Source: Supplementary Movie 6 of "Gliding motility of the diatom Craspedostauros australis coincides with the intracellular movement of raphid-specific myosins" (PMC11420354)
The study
The authors test whether actin and myosins provide the force for diatom gliding. They tag actin and four raphid diatom-specific myosins (CaMyo51A-D) with GFP and compare their behaviour inside living cells with the movement of the cell.

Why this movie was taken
It is the CaMyo51D example in a set showing each myosin in a cell during smooth, sustained gliding. The cell expresses CaMyo51D with GFP at its C-terminus and is on a coverslip, imaged by dual-colour TIRF microscopy, which lights only what lies close to the glass. Upper panel: composite of GFP (green) and chloroplast autofluorescence (magenta), not corrected for cell movement. Lower panel: GFP channel alone (grey), registered by chloroplast tracking so that the cell stays in place and horizontal; shifting black borders come from this correction. One frame every 100 ms; the printed clock runs from 0.0 to 25.0 s. Scale bar 5 µm.

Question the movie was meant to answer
How is CaMyo51D-GFP distributed along the cell, and does its signal move relative to the cell while the cell glides, and if so, how?

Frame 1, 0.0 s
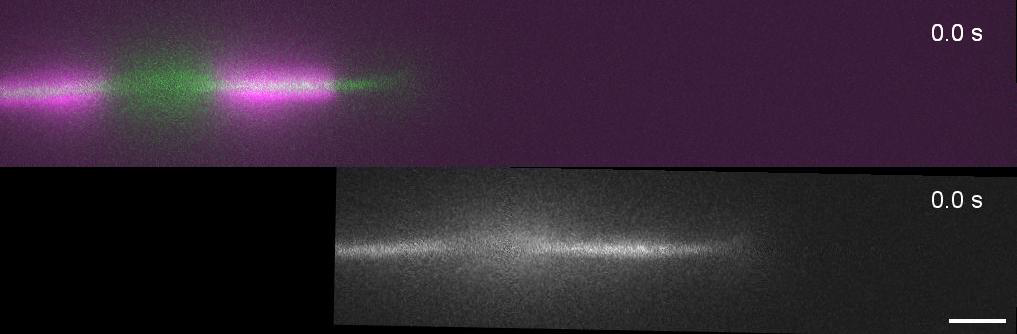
This is a raphid diatom, a cell walled in silica that glides without flagella or changes in shape. In such diatoms, a slit called the raphe runs along the valve in two branches that meet at a central nodule, and paired actin bundles lie just beneath it, inside the plasma membrane. In the long-standing model, myosins on these bundles pull membrane-linked adhesive strands rearward. Because the strands protrude through the raphe and stick to the glass, the cell is driven forward. If CaMyo51D contributes, its signal might travel along the raphe line relative to the cell, and the registered view can test this.

At the start, CaMyo51D-GFP is concentrated in a narrow line along the cell's long axis, as expected for motors at the raphe-associated actin. The line passes beneath both chloroplasts and continues beyond one toward the tapering apex. It is brightest under that chloroplast, but the field is not evenly lit, so this need not mean more motor there. Between the chloroplasts, the signal broadens into a haze that obscures the line, probably a cytoplasmic pool around the nucleus, though out-of-focus light may contribute. The opposite end lies outside the field, and one frame cannot yet show gliding or motor movement.

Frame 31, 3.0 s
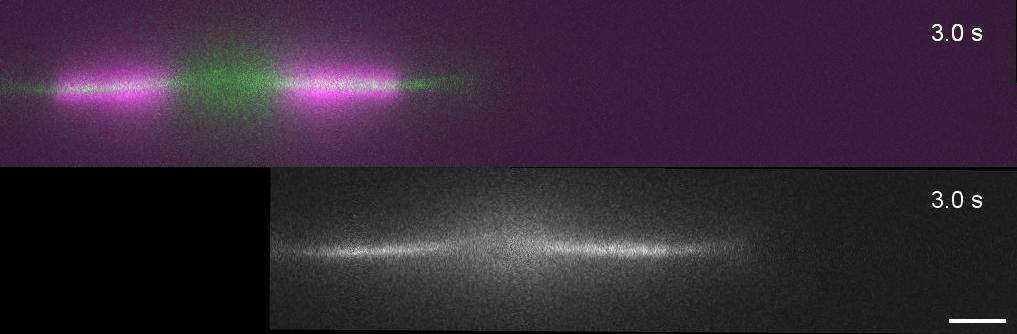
CaMyo51D-GFP clusters are already streaming rearward inside the gliding cell. In the leading raphe branch, faint bright patches appear ahead of the chloroplast and run back beneath it, from near the leading apex toward the cell centre, at about 2.4 µm/s relative to the cell. Several follow one another, each fading before the central nodule, and none clearly runs the other way. This is the direction expected of motors that pull adhesive strands back and so push the cell forward.

The cell glides with the visible tapering apex leading, about 5.7 µm in 3 s: near 1.7 µm/s until 2.4 s, then about 2.6 µm/s. For most of this time the patches therefore slip back faster than the cell advances, so they are not simply held to the glass. As more of the trailing half enters the field, CaMyo51D-GFP proves to line that branch too. The line as a whole and the central haze stay put relative to the cell, because a track that is continuously refilled keeps its average shape while motors stream through it.

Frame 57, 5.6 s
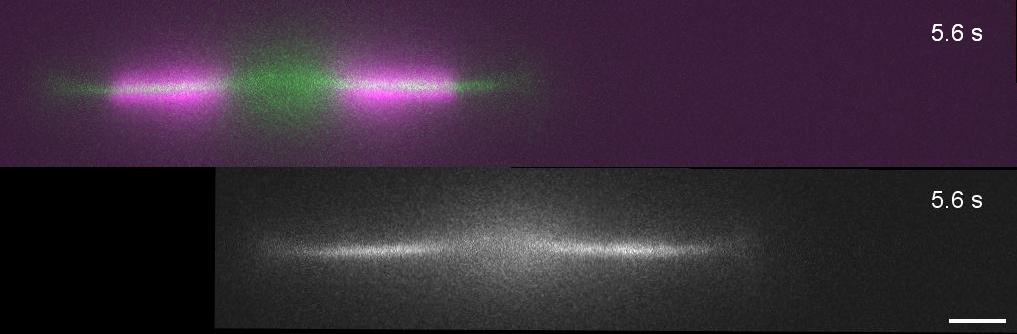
CaMyo51D-GFP clusters keep running rearward along the leading branch while the cell itself slows. They leave the region ahead of the chloroplast and pass back beneath it at about 2.6 µm/s relative to the cell. The cell covers about 3.1 µm from 3.0 to 4.3 s (roughly 2.4 µm/s), then only about 1.8 µm by 5.6 s (roughly 1.4 µm/s), slowest soon after 4.3 s. Averaged over the interval, the patches move back faster than the cell moves forward, so these motors slip relative to the glass. Losing grip between motor, adhesive strand and glass is one way the cell could slow while motors still run, though opposing motors or greater drag could do the same.

The trailing apex has now entered the field, so CaMyo51D-GFP can be seen along both raphe branches, dimming toward each tip. The valve curving away from the glass could cause some of that dimming. Patches in the trailing branch are fainter, but those that move also drift rearward, there toward the trailing apex. The line and central haze keep their places relative to the chloroplasts, so speed is not set by a large shift of CaMyo51D between branches.

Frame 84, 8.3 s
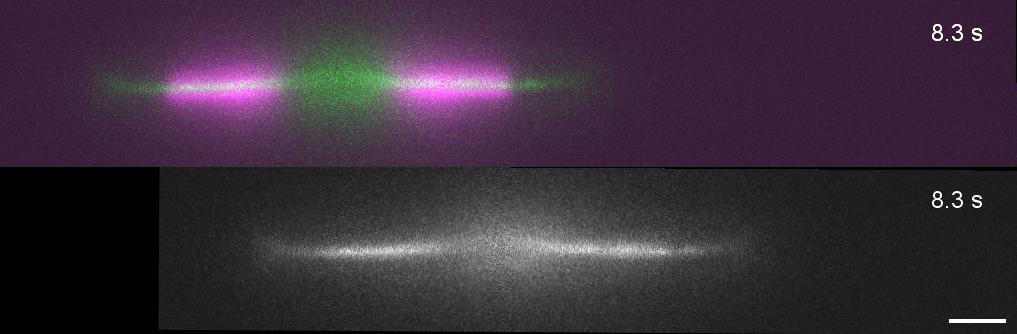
CaMyo51D-GFP clusters stream rearward through the leading branch at about 2.6 µm/s relative to the cell, now bright enough to follow singly. Between 6.0 and 7.0 s a bright area under the leading chloroplast seems to linger, but it is successive clusters passing the same stretch of track: one slips back through it by 6.5 s and another takes its place by 7.0 s. At 7.2 s a further cluster appears ahead of the chloroplast. By 8.3 s it has run back about 3 µm, to just under the chloroplast's front edge, and a new cluster shows ahead of it. Clusters thus enter repeatedly near the leading apex and travel toward the centre.

The cell advances about 4.9 µm in 2.7 s, at roughly 1.3 µm/s until 6.5 s and about 2.4 µm/s from 7.4 s onward. Cluster speed does not double with it, so the recovery probably reflects better coupling of motors to the glass, or less drag, more than faster motors. CaMyo51D-GFP still lines both branches and the central haze moves with the cell, so no large-scale relocation accompanies the change in speed.

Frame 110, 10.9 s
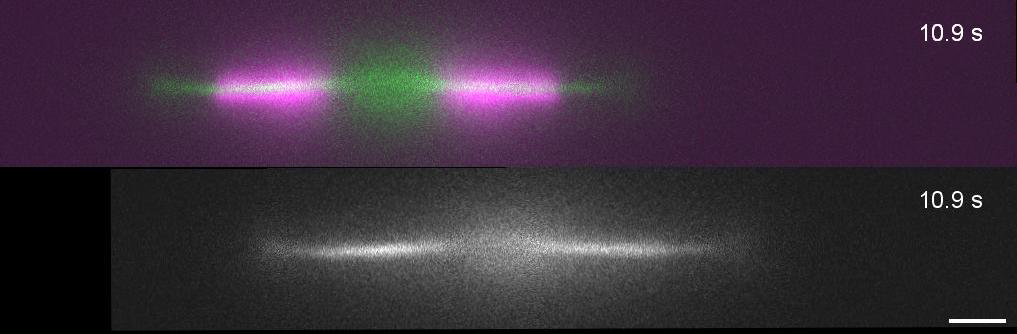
CaMyo51D-GFP clusters keep travelling from the leading apex toward the centre at about 2.7 µm/s relative to the cell. The cluster just under the front of the leading chloroplast at 8.3 s is the compact one seen deeper beneath it at 9.2 s, about 2.7 µm farther back. The spot that lay ahead of the chloroplast at 8.3 s follows behind: it is gone from there by 8.7 s because it has moved under the chloroplast. The leading cluster continues rearward and fades into the line by about 9.8 s, probably by dispersing or leaving the thin lit layer.

The cell slows and recovers again, still gliding toward the same apex. It covers about 4.3 µm in 2.6 s: above 2 µm/s until 8.7 s, only about 1.2 µm/s from 9.0 to 10.2 s, then about 2 µm/s. During the slow phase the clusters still run back at more than twice the cell's speed, so motors keep moving even when their motion is poorly converted into gliding. In the trailing branch a fainter cluster also runs rearward from about 9.4 s, so both branches carry motor in the same direction. The leading line ends this interval somewhat dimmer than the trailing one; uneven lighting across the field could cause this, because the two halves sit at different places in it.

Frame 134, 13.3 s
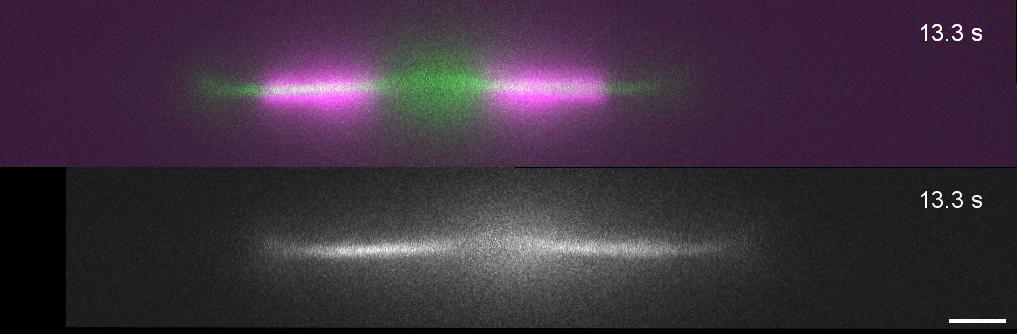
CaMyo51D-GFP moves rearward in both raphe branches during this unsteady stretch. In the trailing branch, the cluster that set out from the nodule side about 9.4 s runs on beneath its chloroplast toward the trailing apex until about 11.8 s, at roughly 3 µm/s relative to the cell. Patches in the leading branch are fewer and weaker than before, but still drift from apex toward centre at about 2.4 µm/s. Motors moving the same way in both halves would pull together, instead of opposing each other across the nodule.

The cell covers about 4.1 µm in 2.4 s: about 1.3 µm/s until 11.3 s, above 2 µm/s until about 12.1 s, then back to about 1.3 µm/s from 12.5 s. These irregular dips without reversal probably reflect adhesive strands gripping and releasing, which nothing here labels. By about 12 s the trailing line is clearly brighter and crisper than the leading one. The chloroplasts' own fluorescence shifts in the same sense, and the leading branch dims as it passes the middle of the field, so uneven lighting is the likeliest cause and motor redistribution is not needed.

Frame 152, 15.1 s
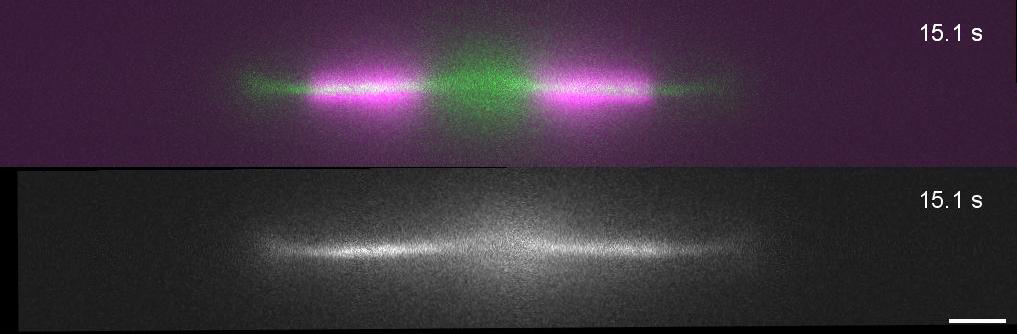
Two CaMyo51D-GFP clusters enter the leading branch near its apex at about 13.5 s and sweep rearward under the chloroplast as the cell makes its fastest run so far. They and their neighbours move back at about 3 to 3.7 µm/s relative to the cell, faster than the 2.4 to 2.7 µm/s seen before. The cell's speed rises from roughly 1.7 µm/s until 14.2 s to about 3 µm/s until 14.8 s, easing by 15.1 s, for about 4.1 µm in 1.8 s. Motor and cell thus speed up together here, with the clusters still slightly ahead. The burst may reflect motors running faster under lighter load, motors coupled more tightly to the glass, or both.

Patches in the trailing branch also drift rearward, at nearly 3 µm/s. CaMyo51D-GFP still lines both branches and the central haze keeps its place. The trailing branch stays brighter through slow and fast phases alike, so the asymmetry does not track speed and fits a lighting difference across the field.

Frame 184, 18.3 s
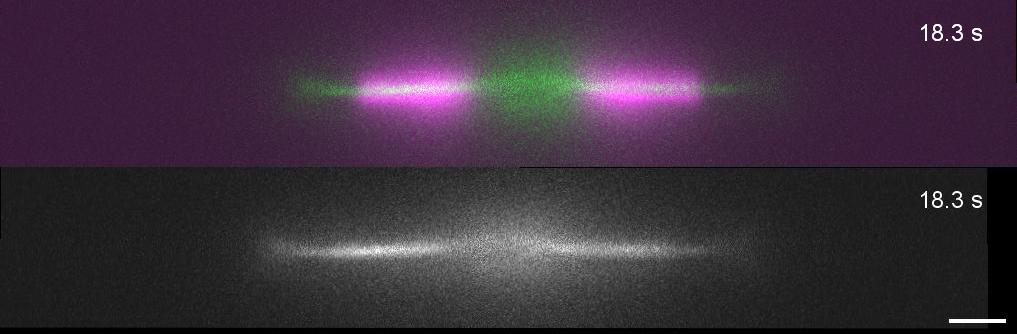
The cell nearly stalls while its CaMyo51D-GFP clusters keep running. It advances about 4.2 µm in 3.2 s: about 2 µm/s at first, down to roughly 0.7 µm/s from 16.4 to 17.5 s, the slowest stretch so far, then abruptly back to about 2 µm/s by 18.3 s. Through the near-stall, clusters in the leading branch still move from apex toward centre at about 2.3 µm/s relative to the cell, including the pair that entered at 13.5 s and a new one ahead of the chloroplast from about 16.7 s. Clusters held to the glass would have slipped back at only 0.7 µm/s. These motors are therefore moving over the glass at about 1.5 µm/s, so motor movement alone does not make the cell move.

The simplest reading is that motors or their adhesive strands lose traction, or work against raised drag, rather than stop; the movie does not show which. The trailing branch also carries rearward clusters, one running back under its chloroplast at about 3 µm/s until 16.0 s, so no opposing stream in the other half explains the stall. CaMyo51D-GFP still lines both branches and the central haze keeps its place. The leading line is no dimmer than before the stall, so loss of motor from it does not explain the slowdown.

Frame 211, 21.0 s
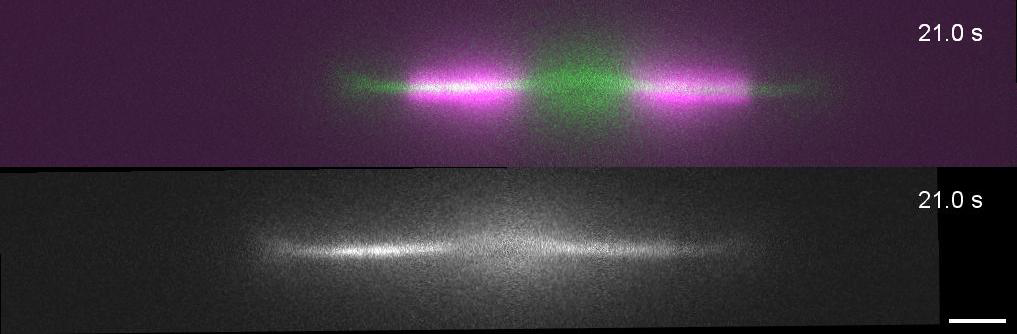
CaMyo51D-GFP streams rearward in both raphe branches while the cell glides at moderate speed. In the trailing branch, two clusters set out from the nodule side at about 19.2 and 19.8 s and run beneath its chloroplast toward the trailing apex, the second at about 3 µm/s relative to the cell. They are the separate bright patches of 20.6 s, and by 21.0 s they have converged and merged into the line. In the leading branch, fainter clusters still move from apex toward centre at about 3 µm/s. Nearer the trailing apex, patch movement is too confused to give a direction.

The cell advances about 4.4 µm in 2.7 s without a stall, running briefly at a little above 2 µm/s near 19 s, then settling to roughly 1.4 µm/s until 21.0 s. Clusters again move back faster than the cell moves forward, so part of their motion is slip relative to the glass. The trailing line stays brighter than the leading one. The chloroplasts' autofluorescence shows a weaker shift in the same direction, so uneven lighting across the field remains the simplest explanation.

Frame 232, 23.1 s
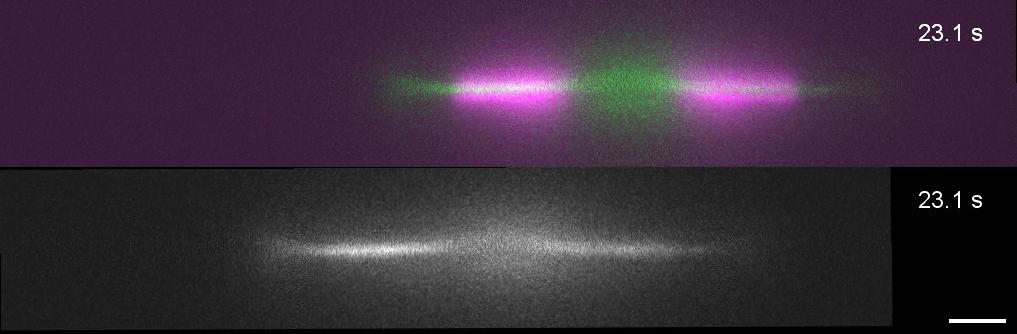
CaMyo51D-GFP clusters continue to run rearward along the leading branch as the cell speeds up. A cluster seen well ahead of the leading chloroplast at about 21.2 s slides back under it by 22.4 s, and patches in this branch move at about 2.8 µm/s relative to the cell. The cell advances about 4.1 µm in 2.1 s, near 1.7 µm/s until 22.4 s, then about 2.5 µm/s to 23.1 s. Its fast phase thus comes close to the cluster speed, as if most motor movement is now converted into gliding; better grip or lower drag could do this.

In the trailing branch the line is bright and its patches too crowded to give a secure direction. Both branches stay lined, the central haze travels with the cell, and the trailing branch remains brighter through slow and fast gliding alike, so this asymmetry does not report the level of drive and probably comes mainly from uneven lighting.

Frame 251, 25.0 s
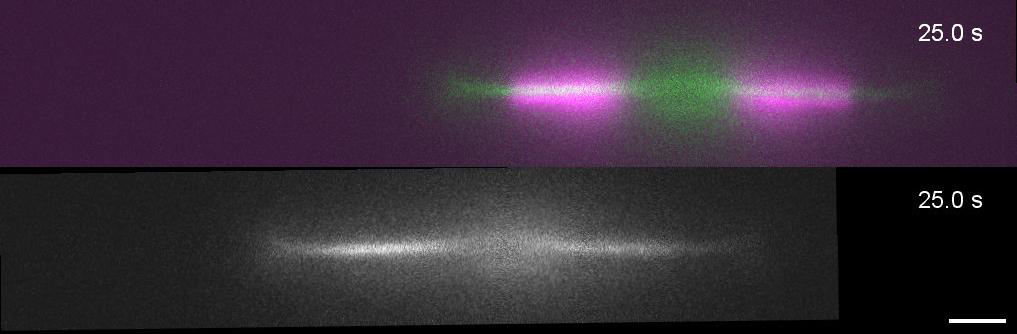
The cell ends the movie accelerating, and CaMyo51D-GFP clusters in the leading branch still run from apex toward centre, at about 2.6 µm/s relative to the cell. The cell advances about 4.9 µm in 1.9 s: roughly 1.8 µm/s until 23.7 s, then progressively faster to slightly above 3 µm/s by 25.0 s, matching or exceeding its earlier fastest run. By the last second the cell moves forward at least as fast as these clusters move back, so they are now nearly stationary over the glass. That is what tight coupling through adhesive strands would look like, though no strand is visible.

Direction has never reversed while speed has varied about fourfold to fivefold, so the drive appears set in one direction while its conversion into gliding varies. Both branches stay lined, the trailing one brighter, and the central haze travels with the cell. Patches in the trailing branch give no secure direction here. The rearward stream fits a motor that helps propel the cell, but the movie shows movement and not force, so that role remains an inference.

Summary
In raphid diatoms, paired actin bundles lie beneath the raphe. In the adhesion model, myosins on them pull adhesive strands rearward, and grip on the glass converts this pull into forward gliding. Here the cell glides toward the same apex for all 25 s, advancing about 45 µm (mean about 1.8 µm/s) without a reversal. Its speed is irregular: it slows around 4.3–5.6 s and 9.0–10.2 s, nearly stalls at 16.4–17.5 s (about 0.7 µm/s), and reaches about 3 µm/s near 14.5 s and at 25.0 s.

CaMyo51D-GFP lines both raphe branches, visible together from 5.6 s, and fades toward the apices. A haze between the chloroplasts, probably cytoplasmic motor around the nucleus, travels with the cell. Within the line, clusters stream rearward throughout, most clearly in the leading branch. They keep moving during the near-stall, so the motor's movement and the cell's movement are only loosely matched.

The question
The movie answers both parts. CaMyo51D-GFP forms a line along both raphe branches with a diffuse central pool, and its overall shape keeps its place relative to the chloroplasts. Inside that stable outline, signal moves. In the leading branch, clusters appear ahead of the chloroplast, run beneath it toward the centre, and fade before the nodule. Their speed relative to the cell is about 2.7 µm/s (usually 2.4–3.0, and up to about 3.7 in the burst near 14.5 s), in the direction opposite to gliding. One can be followed from 7.2 to 9.8 s, a pair from 13.5 to about 16 s.

In the trailing branch, clusters are fainter and sparser but also move rearward, toward the trailing apex (9.4–11.8, 14.8–16.0 and 19.2–21.0 s). Their direction is unclear near the trailing apex from about 18 s and throughout that branch after 21 s. Rearward movement in both halves is what motors driving forward gliding would do, but force and adhesion are not measured here.

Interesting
1. Clusters usually move back faster than the cell moves forward, most strikingly at 16.2–17.5 s (about 2.3 against 0.7 µm/s), so they slip over the glass; by 25.0 s the two speeds nearly match. Varying traction between motors, strands and glass could explain the uneven gliding. The mismatch is well supported, its cause is not; imaging strands or traction alongside GFP would test it.

2. Direction may differ between cells. In the study's companion movie of CaMyo51D moving from the apices to the centre, clusters converge from both ends while that cell glides forward, whereas here both halves run rearward. This motor may therefore not always pull in the gliding direction in both branches, and other myosins may share the drive. Following cells through reversals, with two myosins labelled, would help.

3. The leading branch becomes dimmer than the trailing one, mainly between about 10 and 12 s and again after 20 s. Each branch dims as it passes the middle of the field, and chloroplast autofluorescence shifts the same way, so uneven lighting accounts for most of the change. A modest constant difference, with the trailing branch brighter at the same place in the field, may be real or may reflect tilt; a uniform membrane marker would tell.

